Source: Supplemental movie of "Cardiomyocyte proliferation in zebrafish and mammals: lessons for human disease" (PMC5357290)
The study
The authors compare how zebrafish and mammalian hearts respond to damage, and discuss the zebrafish embryo as a model. One method they present is a targeted laser aimed at a chosen part of the heart in a living embryo.

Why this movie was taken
To illustrate the laser method. It shows the heart region of one zebrafish embryo at 72 hours post fertilization, given a single laser pulse aimed at the atrioventricular cushion, between atrium and ventricle. It is a single-panel view that looks like colour transmitted light, with no fluorescent reporter mentioned. The small red spot with a circle is not explained; it probably marks the laser aim and is not a biological signal. Genotype, frame interval, moment of the pulse and scale are not given, and no clock or scale bar is visible in the frames supplied. The file has 77 frames, about 39 of them distinct, so many are repeats.

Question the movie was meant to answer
What, if anything, does a single laser pulse at this site do to the beating of the heart chambers and to the movement of blood?

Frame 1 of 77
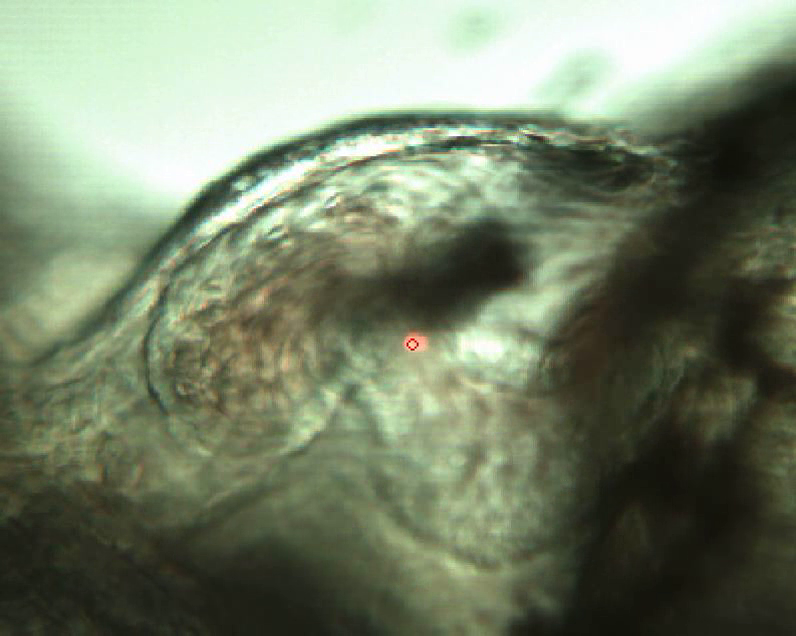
The three-day-old zebrafish heart is a two-chambered pump in which the atrium fills from the veins and pushes blood through the atrioventricular canal into the ventricle, which ejects it toward the gills and body. From other work, pacemaker cells at the atrial inflow start each beat. The wave crosses the atrium, slows in the canal's myocardium and then activates the ventricle, so the chambers contract in turn. Endocardial cells lining the canal are remodelling from cushions into valve leaflets that limit backflow. A pulse here could therefore injure the valve-forming endocardium, the delaying muscle, or both, giving leakage, conduction block or arrest.

In this frame, two rounded chambers lie beneath the curved body wall and meet at a notch, with the aim mark close to that junction. I cannot firmly name them from one still, though following which contracts first should help. The reddish-brown tint in the chamber nearer the body wall probably comes from haemoglobin in packed erythrocytes; the other looks paler. The dense dark patch over the junction is probably skin or pericardial pigment, and it hides part of the canal. Neither chamber shows an obvious tear or escaped blood, but one frame cannot reveal rhythm or flow, or whether the pulse has been fired.

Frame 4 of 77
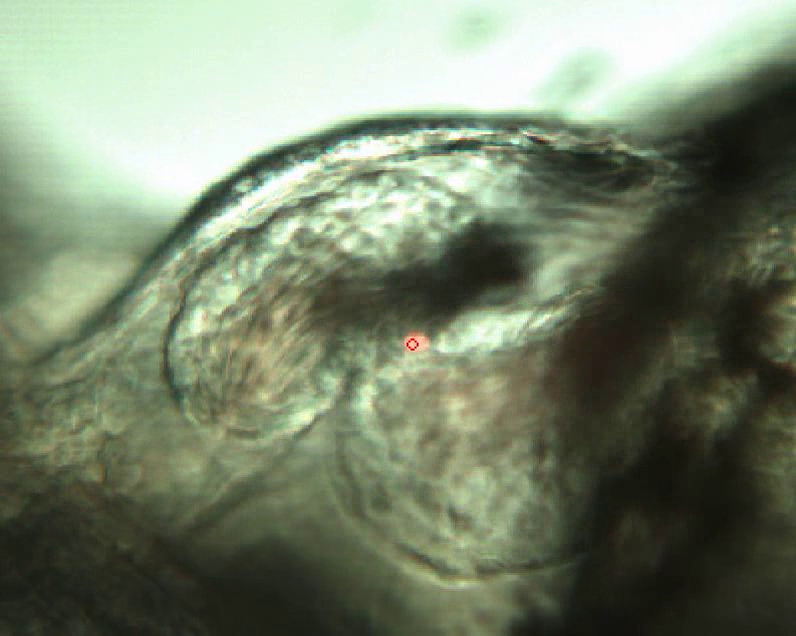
The heart is beating, and its chambers change volume in opposite directions: the one nearer the body wall empties while its partner fills. The emptying chamber's outer wall draws inward and its erythrocytes blur into streaks, probably because they are moving fast. Meanwhile the second chamber, pale at first, rounds out and takes on the tint and grain of blood.

The emptying chamber's thick, cobbled inner wall looks like the muscular, trabeculating ventricle, so I now read this as ventricular ejection while the atrium refills from the veins. One partial beat cannot exclude the reverse naming, or some of the filling being leakage back through the canal. The reciprocal timing suggests conduction between the chambers still works, but repeated beats must confirm that.

The dark patch over the junction holds its place while the chambers move beneath it and lacks the tint of haemoglobin, so pigment in overlying tissue remains its likeliest source. The canal shows no visible lesion, so I see no evidence that the pulse has acted yet.

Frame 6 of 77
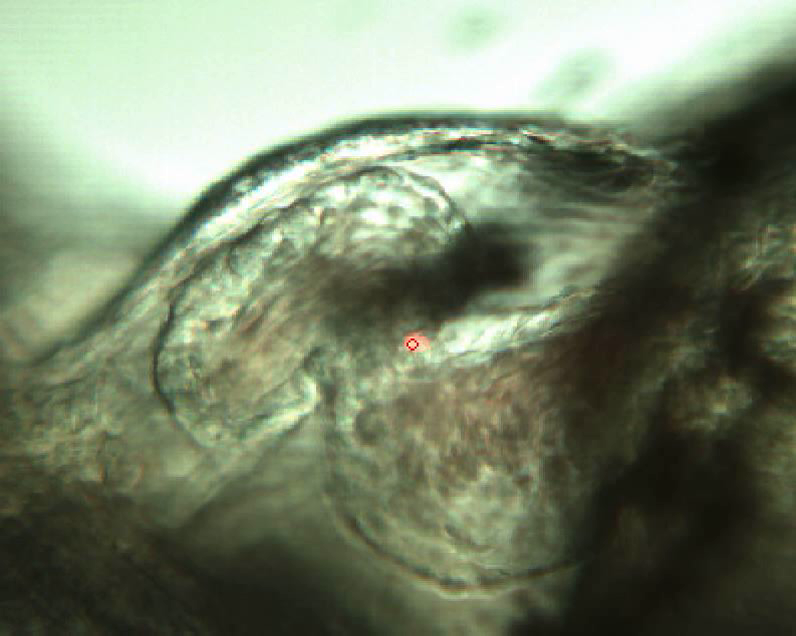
The ventricle is now near the end of its contraction, while the atrium goes on filling. As ventricular cardiomyocytes shorten, they thicken the wall inward, because muscle keeps its volume. The wall now stands out as a thick, folded rim, especially beside the notch, around a narrower band of blood. The ventricle's end near the dark patch has drawn into a rounded contour, leaving clear space around it, probably pericardial fluid. Meanwhile the atrium bulges slightly and its erythrocytes form a denser, streaked mass, as expected if venous blood is entering a relaxed chamber. This strengthens the chamber naming, although some backflow through the canal could add to that filling.

The dark patch stays put while the ventricular wall moves past it, which further supports overlying pigment.

Both chambers remain mechanically active, and the targeted junction shows no clear lesion, so the pulse has had no recognisable effect yet.

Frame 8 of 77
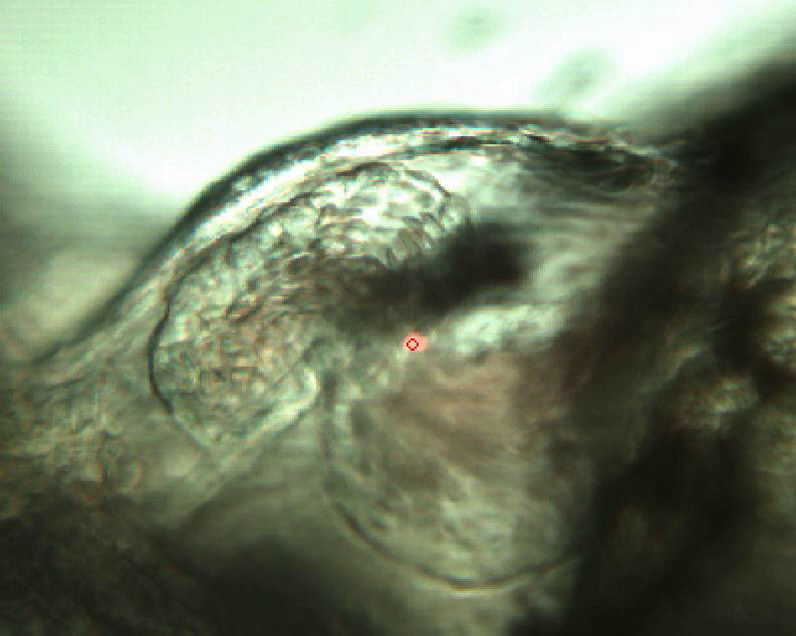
The ventricle seems to have finished ejecting and to be starting to relax. Its wall and contents, smeared by motion before, now resolve into a cobbled mesh, so the muscle has almost stopped moving, and its free end has shifted slightly outward. This mesh probably combines cardiomyocyte outlines with erythrocytes left in the lumen, since an embryonic ventricle does not empty completely. Relaxation begins as the cells pump calcium back into their stores and crossbridges detach.

The fast movement is now in the atrium, where erythrocytes that looked grainy have blurred into streaks near the canal and roof. The roof also shifts, narrowing the clear space above it, while the opposite wall barely moves. This fits late venous filling or the very start of atrial contraction; one blurred frame cannot give flow direction, so backflow through the canal remains possible.

The canal shows no visible rupture or leaked blood, and both chambers still change state, so there is no sign of arrest.

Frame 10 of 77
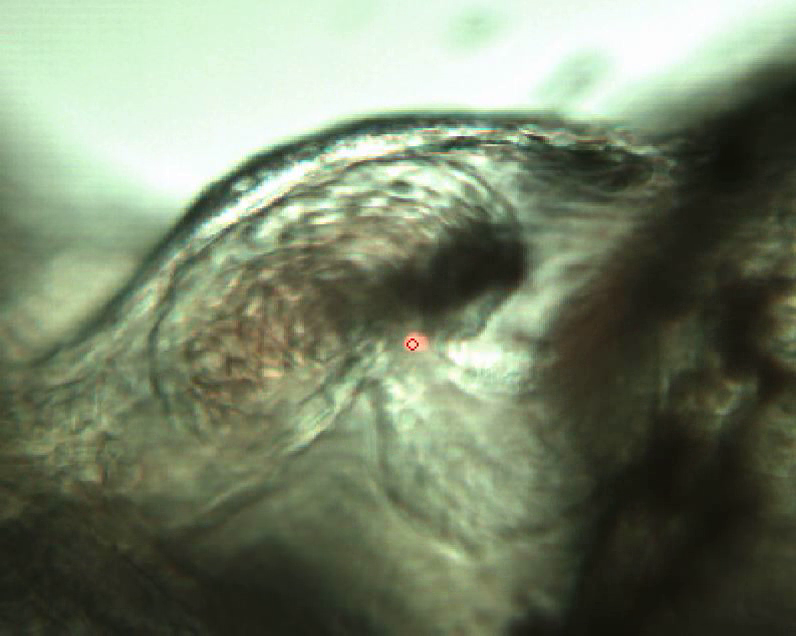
The atrium has now contracted and pushed its blood through the canal, so the ventricle is refilling. The atrial wall has drawn inward from the pericardial space, and its lumen has lost most of its haemoglobin tint. The relaxed ventricle has gained that tint, its mesh giving way to curved streaks of erythrocytes along the outer curve and a dense, grainy mass opposite. This transfer fits forward flow through an open canal, although some blood may also have returned to the veins. The streaks in frame 8's atrium therefore probably came near the start of this contraction.

Filling has stretched the ventricular wall beside the notch and rounded its free end around the dark patch. The patch itself has not moved: the swelling chamber slides beneath it and darkens its borders with blood, as expected if the patch is overlying pigment.

Ventricular emptying followed by atrial emptying completes most of one cycle. The canal still passes blood, and nothing yet shows block, arrest or a pulse effect.

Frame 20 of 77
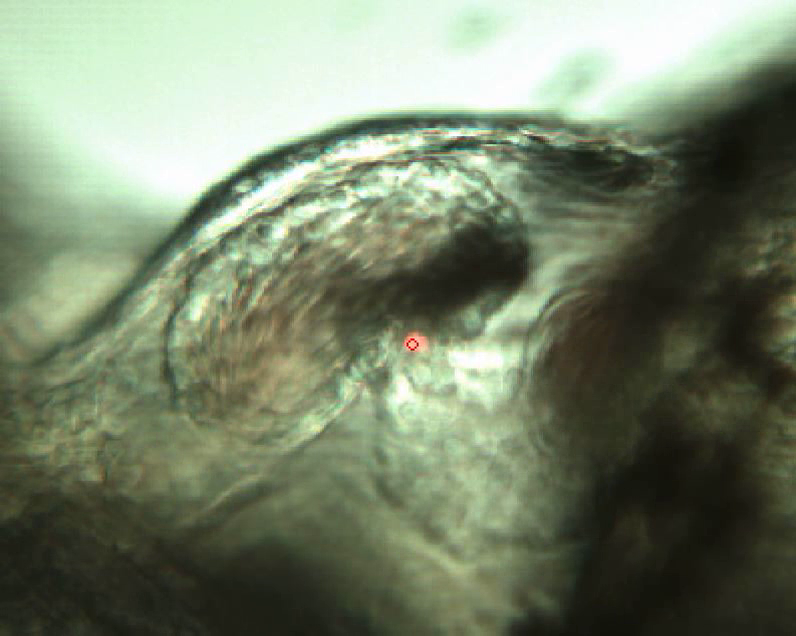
The heart has gone through another full sequence of filling and emptying, and conduction between its chambers still looks intact. The ventricle contracted to a small, thick-walled chamber while the atrium filled with haemoglobin-tinted blood. By frame 18 the atrium was contracting and the ventricle had swelled out to its widest position. At frame 20 the atrium is small and pale, and the ventricular outer wall has already drawn inward while its erythrocytes streak along the chamber, so ejection has probably just begun. This repeated order supports the chamber naming and suggests that the canal muscle still relays excitation after a delay, although unknown frame timing prevents a rate estimate.

A rounded, blood-tinted compartment now stands out beside the shrunken atrium, probably the venous inflow or the atrium's own inflow end. Its blood could be arriving from the veins or pushed back by atrial contraction; direction is not resolved.

At its smallest, the ventricle withdrew from the dark patch and left it outside the chamber outline, as overlying pigment would allow. The canal shows no lasting lesion or pooled blood, hence no recognisable pulse effect.

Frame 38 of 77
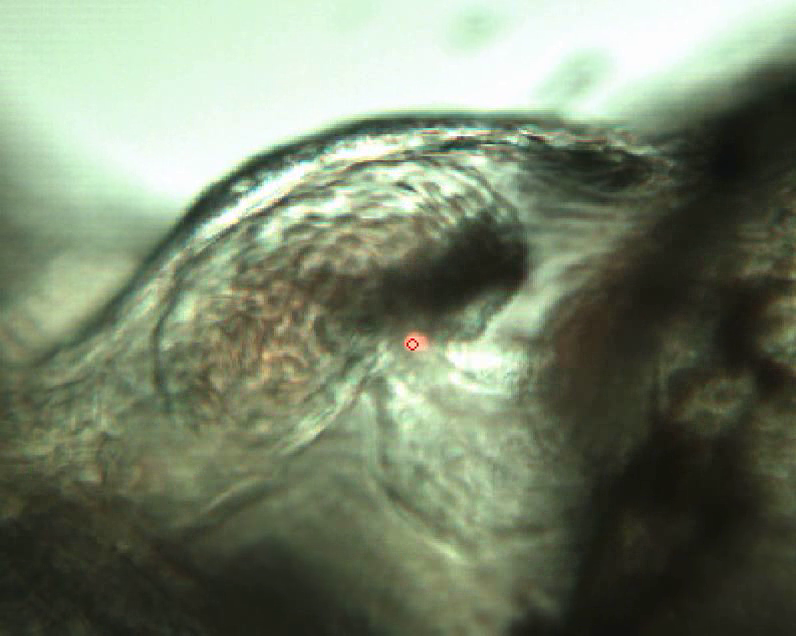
The heart keeps cycling in the same order, and the ventricle is now at or near full filling. The atrium has just contracted: its erythrocytes blurred into a fan of streaks converging on the canal, then it shrank and paled while the ventricle swelled with tinted blood. That transfer makes mainly forward flow through the targeted canal the best reading, though it cannot exclude a small leak. From other work, some backflow through the canal is normal before the valve leaflets mature (PMC2773122). The packed erythrocytes now resolve as grains, so blood is nearly still, probably in the brief pause before ejection.

In the beat between, streaks along the ventricle followed the full state and preceded shrinkage, the same order of filling, pause and ejection.

Both chambers still fill and empty about as fully as before, and full ventricles recur roughly every nine frames, arguing against obvious slowing or block, although sampling is sparse. The cushion region shows no persistent lesion or blood pooling, so no pulse effect is recognisable.

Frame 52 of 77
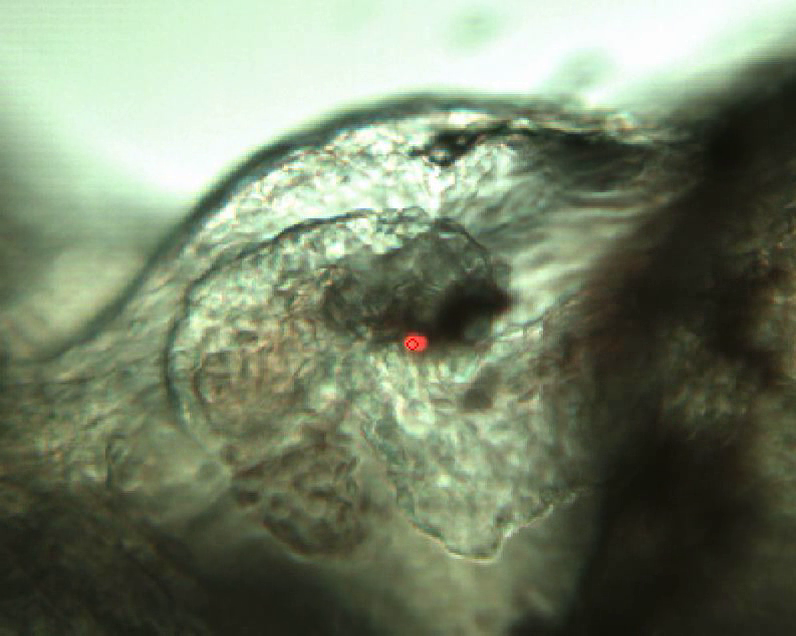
The heart has gone from vigorous pumping to standstill, most likely because the pulse has acted. At frame 43 the ventricle was ending ejection and the atrium was filling. At frame 44 the ventricle is abruptly drawn in further than at any point in the earlier beats, roughly doubling the clear space under the body wall, and the atrium has lost much of its blood without the ventricle filling. Thereafter neither chamber cycles. Through frame 52, about one earlier beat interval, the ventricular wall only eases outward while the atrium pales and its edge crumples. Surrounding tissue keeps its place but changes texture, so a cut or refocus may exaggerate the suddenness.

The dark patch is replaced by a dense mark reaching the aim point, with a greyish dome beside it. This may be a laser burn, as marks at pulsed sites are known from related work (PMC3819623), or pigment seen at another focus.

A tinted, blurred mass fills the gap outside the chambers beside their notch at frame 44 and resolves into rounded grains by frame 46. Neither chamber entered that gap in earlier beats, so these are probably erythrocytes bleeding into the pericardial space and settling. A torn wall would empty the chambers; calcium entering injured cardiomyocytes could hold the ventricle contracted and disrupt conduction. The movie cannot separate these.

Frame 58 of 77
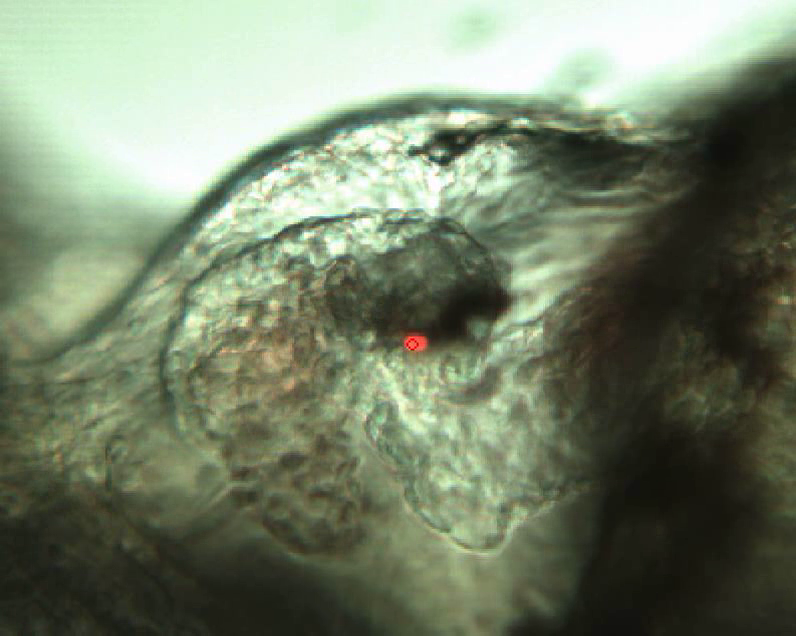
The heart is still at a standstill as a pump, but its chambers keep changing shape slowly and in one direction. The ventricle eases outward very slightly and gains tint in its centre, and its erythrocytes stay grainy, so blood is entering slowly rather than by a beat. The atrium's free edge draws steadily inward and its scalloped margin smooths, while the small dark structure below the canal stretches into a curved band. Because the edge creeps without rebounding, passive recoil of an emptying chamber fits better than a contraction, although twitches shorter than the frame interval could be missed.

Tint also deepens slightly near the venous inflow, perhaps because returning blood is held up there. Some of the blood entering the ventricle may be the last of the atrium's content draining through an open canal.

The clump beside the notch keeps its place and grain, although its border with the ventricle is less distinct. Blood outside the chambers remains the likelier reading, but an overlapping part of the ventricle cannot be excluded. Absence of renewed ejection favours pump failure over one skipped beat, but cannot separate wall damage from disrupted conduction.

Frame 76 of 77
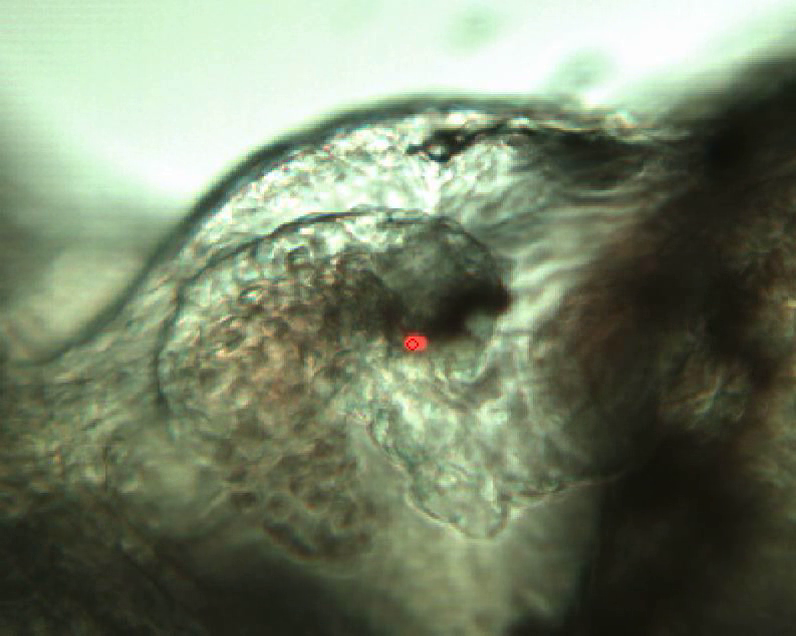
The heart stays in arrest as a pump, while blood slowly gathers in the ventricle and at the venous inflow. Over about two earlier beat intervals neither chamber completes a fill-and-eject cycle; both drift smoothly, and ever more slowly, with no resolved twitch.

The ventricle widens slightly and its tint deepens until it nearly matches that of a filled ventricle before the arrest, although its wall has not returned to its fullest position. Its erythrocytes now resolve as separate rounded cells beneath the outer wall, so they are barely moving. A ventricle that clenched at the start and is now slowly relaxing fits this better than one locked in contraction. The blood may seep through the canal or back from the outflow.

The atrium stays pale and keeps shrinking, its free edge now further in than in the earlier beats, while a rounded, tinted compartment forms at its inflow, probably venous blood damming up. The clump beside the notch persists with grains about the size of those in the ventricle, which favours leaked erythrocytes without proving a breach.

The likely pulse thus stopped effective pumping and flow, but the movie cannot separate conduction failure from tissue damage. It ends after less than four earlier beat intervals of standstill. In related work a single pulse to the ventricle gave a pause of 2 to 4 s, then a slow rhythm that sped up over minutes (PMC3819623), so recovery here may simply lie beyond the end.

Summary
The three-day-old zebrafish heart pumps blood by contracting its atrium and ventricle in turn. From other work, excitation starts at the venous inflow and is delayed in the atrioventricular canal (PMC8558220), so the ventricle fills before it ejects. From frame 1 to about frame 43, the chambers exchanged blood in that order. The ventricle had nearly emptied by frame 6 while the atrium held tinted blood, and it had refilled by frame 10 as the atrium paled. This cycle repeated about every nine frames, without obvious slowing.

At frame 44 the rhythm stopped abruptly. The ventricle had drawn in further than in any earlier beat, the atrium had lost blood without filling it, and a tinted mass lay outside the chambers. Through frame 76 there was only smooth, slowing drift: the ventricle eased outward and regained tint, the atrium kept shrinking, and blood probably gathered at the venous inflow. Neither chamber completed a beat. Real elapsed times are unknown because the frame interval is not given.

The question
The movie answers this partly. Both chambers beat and moved blood through frame 43; from frame 44 effective pumping ceased and erythrocytes nearly stood still, as frames 52 and 76 show. The timing, and a dense mark now reaching the aim point, suggest that the pulse stopped the heart, but the pulse itself is not marked. Tissue texture also changes at frame 44, so a cut or refocus may hide the transition. The standstill shown lasts under four earlier beat intervals. In related work one pulse to the ventricle caused a 2 to 4 s pause, then a slow rhythm that gradually sped up (PMC3819623), so this movie may end before recovery. Because a ventricular pulse also paused the heart there, arrest alone cannot show that hitting the cushion was decisive; an off-target control is needed. Conduction failure, muscle injury and blood loss remain possible causes, and brief twitches cannot be excluded.

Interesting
First, the ventricle regains tint between frames 46 and 76 without visible beats, almost to its earlier filled level. An initially clenched ventricle may be relaxing and drawing blood from the atrium through an open canal, or blood may return from the outflow. I am fairly sure of the filling, but not its source; fast imaging of labelled erythrocytes would show direction.

Second, the tinted mass beside the notch is blurred at frame 44, grainy by frame 46 and then stays in place. Neither chamber entered that gap in earlier beats, and mild pericardial bleeding followed ventricular pulses in related work (PMC3819623), so I favour leaked erythrocytes, fairly confidently. Tissue newly in focus could look similar; erythrocyte and endocardial reporters, imaged in depth, would separate these.

Third, both chambers stop together, although an isolated canal block should leave the atrium beating. This may mean that injury or calcium overload spread, that mechanical shock silenced the pacemaker, or that an emptied atrium beats too weakly to see. I am confident that pumping is lost, but not that electrical activity is. Calcium or voltage imaging, with pulses aimed at the atrium, ventricle and nearby tissue, would test this.

